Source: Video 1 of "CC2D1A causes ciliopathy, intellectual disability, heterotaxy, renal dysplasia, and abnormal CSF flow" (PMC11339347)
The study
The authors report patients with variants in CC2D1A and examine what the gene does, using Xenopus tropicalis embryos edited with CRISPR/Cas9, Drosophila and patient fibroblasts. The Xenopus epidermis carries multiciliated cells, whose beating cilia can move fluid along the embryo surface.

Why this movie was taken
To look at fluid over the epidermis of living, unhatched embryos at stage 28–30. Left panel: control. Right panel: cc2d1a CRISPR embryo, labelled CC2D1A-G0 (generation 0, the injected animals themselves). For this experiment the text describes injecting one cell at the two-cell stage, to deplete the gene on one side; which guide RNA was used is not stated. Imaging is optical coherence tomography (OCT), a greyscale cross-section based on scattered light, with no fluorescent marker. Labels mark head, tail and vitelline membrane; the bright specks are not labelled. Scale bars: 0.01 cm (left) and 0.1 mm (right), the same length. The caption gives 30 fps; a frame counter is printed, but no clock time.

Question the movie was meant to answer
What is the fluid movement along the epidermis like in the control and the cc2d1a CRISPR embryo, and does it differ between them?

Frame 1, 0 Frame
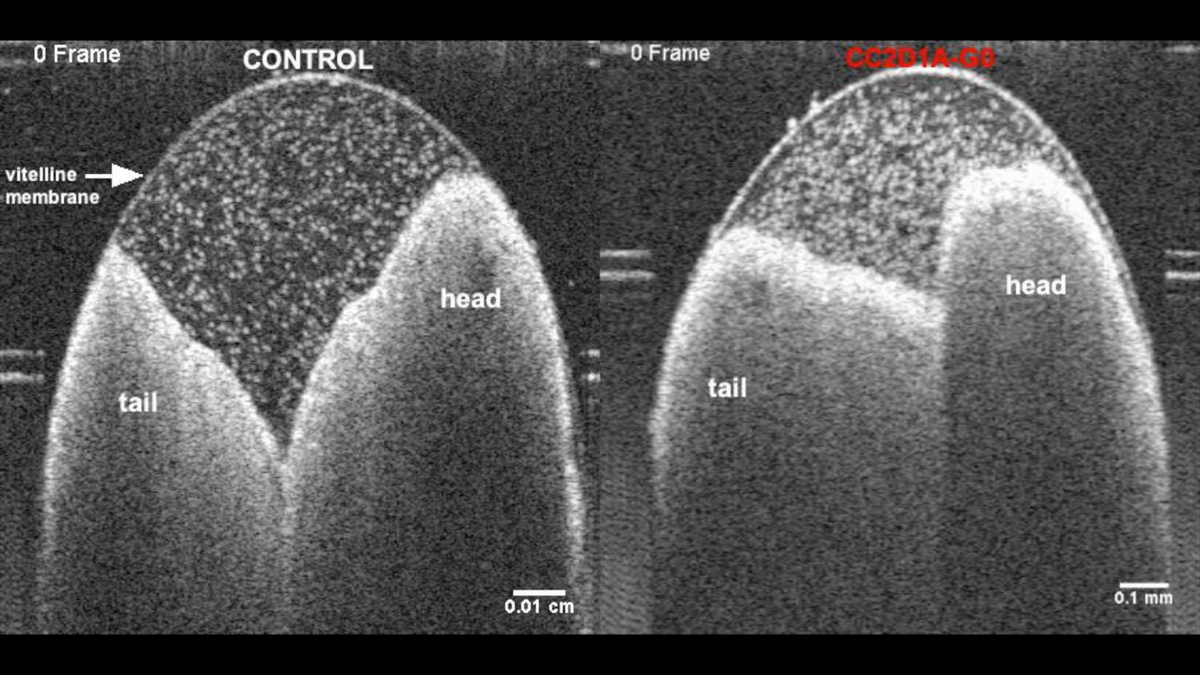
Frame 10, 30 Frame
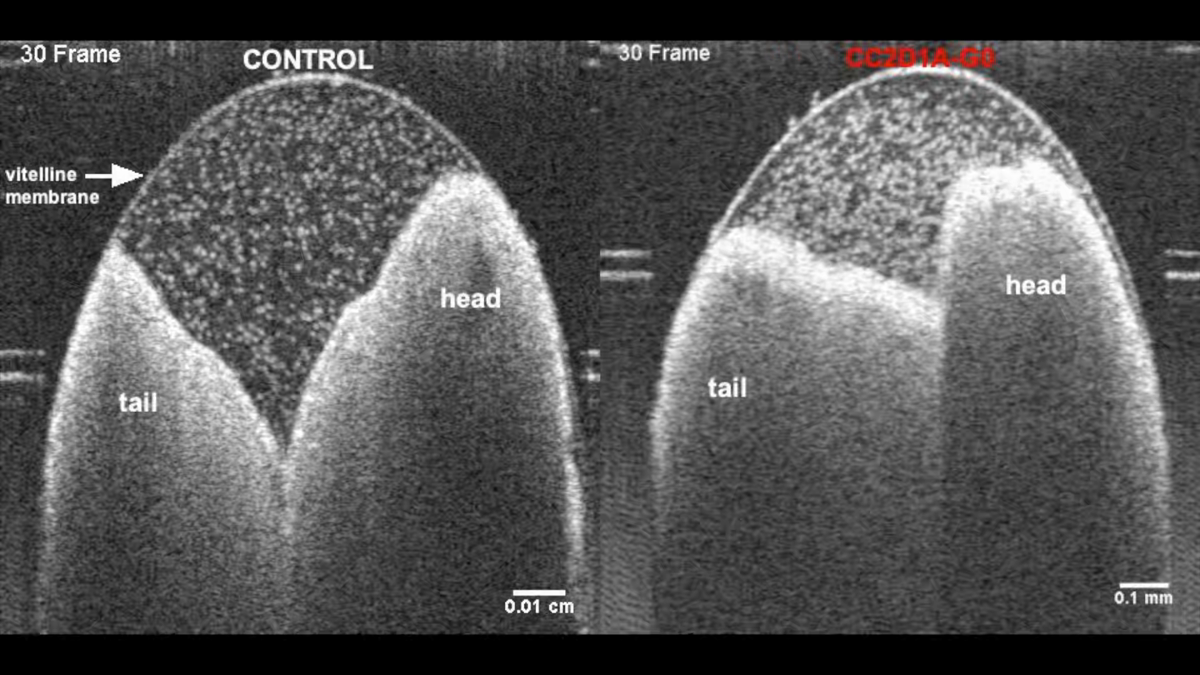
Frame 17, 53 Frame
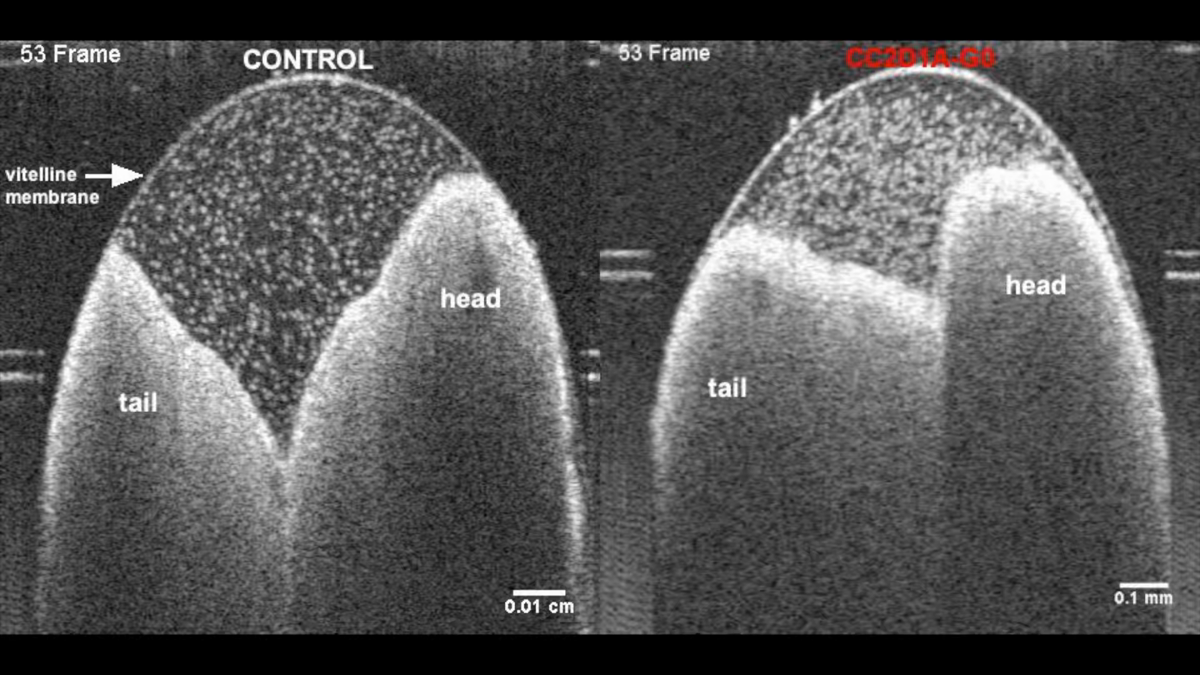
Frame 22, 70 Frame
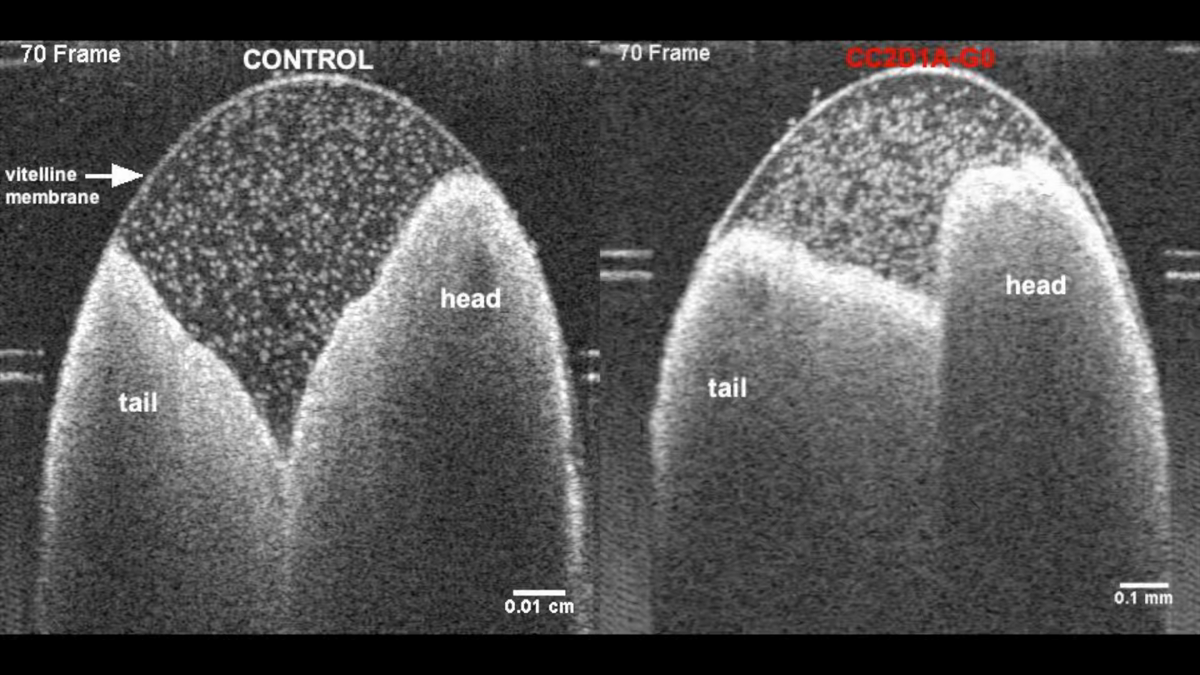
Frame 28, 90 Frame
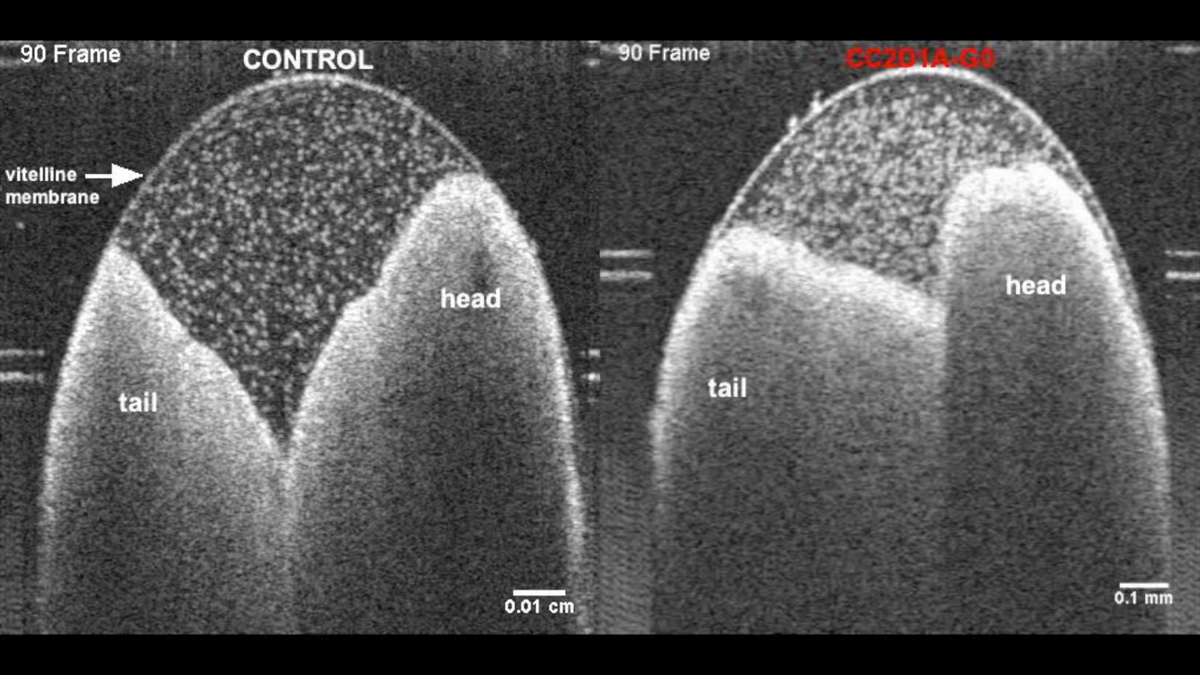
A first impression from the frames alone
Residual slow circulation runs opposite to the control's loop and is confined to one patch. Seen: fluid rises off the mid-tail skin at up to about 10 µm/s (taking 30 fps as real time), turns toward the tail and sinks along the tail-side membrane. Fluid around the head stays within about 2 µm/s. In the control, fluid beneath the membrane runs from tail to head. Inference: viscosity stops a pocket this small almost at once, so something must keep driving the creep. A few unedited or misoriented multiciliated cells are possible. So are settling, imaging-light heating and slow membrane or body relaxation. Reversed residual flow would point to altered polarity or to a non-ciliary driver rather than a uniformly weakened pump.

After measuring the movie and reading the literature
Weak local flow persists in edited frog embryo
In the one gene-edited frog embryo filmed, described as having lost its skin-driven flow, fluid still streams slowly off one stretch of tail skin and along the outer side of the head, and wherever the direction beside the tail skin could be measured it ran toward the tail, as in the one control.

First, what cannot be settled: there is one CRISPR embryo, one control, one slice of each, and no stain, tracer, volume scan or cilia block. What drives the flow is untested.

The paper presents the right-hand embryo as having lost its cilium-driven flow. Most is gone, but not all. I tracked specks by correlating image patches between frames; the control served as the positive case and showed its strong loop. In the CRISPR embryo a stream rises from mid-tail skin at 6-9 µm/s if the movie is real time. It is upward in 5 of 5 time fifths, inverts when frames are reversed, vanishes when shuffled, and exceeds tissue drift. Fluid along the tail-side membrane sinks at 1-2 µm/s. The first reader's core sighting is right.

Three readings built on it need changing. It is not a closed loop in this slice: upward flux exceeds downward at 6 of 6 heights with 3 of 3 settings, about ten to one near the skin. My tracker under-reads slow drift by up to 40%, which leaves more than five to one there. It is not one patch: specks in the thin outer head gap move toward the apex in 46 of 50 window-fifths, though their speed depends on method. And it is opposite to the control only on the membrane side: beside the tail skin, 20 of 42 windows run tailward, none headward and 22 are undecided, against 18 of 30 tailward in the control. Reversal of the driver is therefore not supported, though not excluded.

The simplest cause is leftover ciliated cells. One cell of two was injected; Fig S4 shows many ciliated cells on injected sides and an intact uninjected side; Fig S1 shows uncut and in-frame alleles; the authors acknowledge mosaicism. That such cells lie under these patches is inferred.

Two results go against a simply weakened pump. The tail stream is steeper, more away from the skin, than most control flow hugging the skin, and the control shows no consistent flow in its own outer head gap. Out-of-plane flow and different posture could explain both; so could altered beat direction. Beam heating is not excluded, but fluid over the bright head top is still (8 of 8 windows).

Surviving ciliary patches driving measurable flow are already reported for Xenopus skin with the same imaging (PMC5678121). What is left as new is one example in a cc2d1a CRISPR embryo: for this embryo, "loss of fluid flow" means strong reduction.

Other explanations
(1) Altered ciliary polarity: about 10%. For: opposite turn at the tail-side membrane, steep skin-normal stream, head-gap flow not seen in the control. Against: 0 of 42 near-skin tail windows headward. Untested: basal-body or rootlet orientation.
(2) Different slice or pocket shape making the far-side turn look reversed, whatever the driver: likely contributor, compatible with the best explanation (deep cleft in control, shallow floor and steep head wall in CRISPR). Cannot be tested from two 2D movies.
(3) Thermal convection from the beam: about 8%. For: the stream points up in the image. Against: no rise over the bright head top, 8 of 8 windows under 0.5 µm/s; oblique flow in a thin gap is hard to get by buoyancy (inference). Untested: lamp power.
(4) Membrane or body relaxation or section drift: about 3%. No decay over 5 fifths; small tissue drift. The local membrane shift of up to 1.3 px is far below particle travel.
(5) Settling: about 2%. Main motion is upward; dish orientation is not stated.
(6) Tracking or compression artefact: about 1% for the streams (fails shuffle test). It does bias slow areas toward zero.
The remaining few per cent is for causes not listed.

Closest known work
- Nearest: PMC5678121 (opened, passages). OCT particle tracking on Xenopus embryo skin: after calcium-shock deciliation, a few ciliary patches remained in some embryos and generated measurable flow. Same: residual patches, same imaging. Differs: chemical loss, not editing; passages read give no reversed or locally rising flow. Left as new here: only that such residual flow is visible in a cc2d1a CRISPR embryo described as having lost flow, with a local pattern, n = 1.
- PMC7616087 (opened, passages): in wild-type Xenopus each multiciliated cell's flow is described by a local force near the skin. Supports local driving; micrometre scale.
- PMC7785698 (opened, passages): flow persisted in dlg5-depleted Xenopus brain, residual cilia suggested. Brain, not skin.
- PMC7731788 (opened, passages): OCT speeds of cilia-driven brain flow, 3.5-33 µm/s; loss when cilia are paralysed.
- PMC11870595 (abstract only): mosaic of microflows in the brain's lateral ventricles.

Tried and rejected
Mean-subtracted correlation in slow regions: scattered, low-correlation vectors, so raw correlation at long lags was used there, with its under-reading measured by injected drift. Lag-3 tracking lost the control's fast tail-side flow; lag 1 used. Frame duplication: none. First flux lines stopped at the head wall, which omitted fluid above the head at y 150; redone full width with the same result. Closed loop: rejected. Single patch: rejected. My earlier wording that near-skin flow is tailward "wherever appreciable" is narrowed to 20 of 42 windows, 22 undecided.

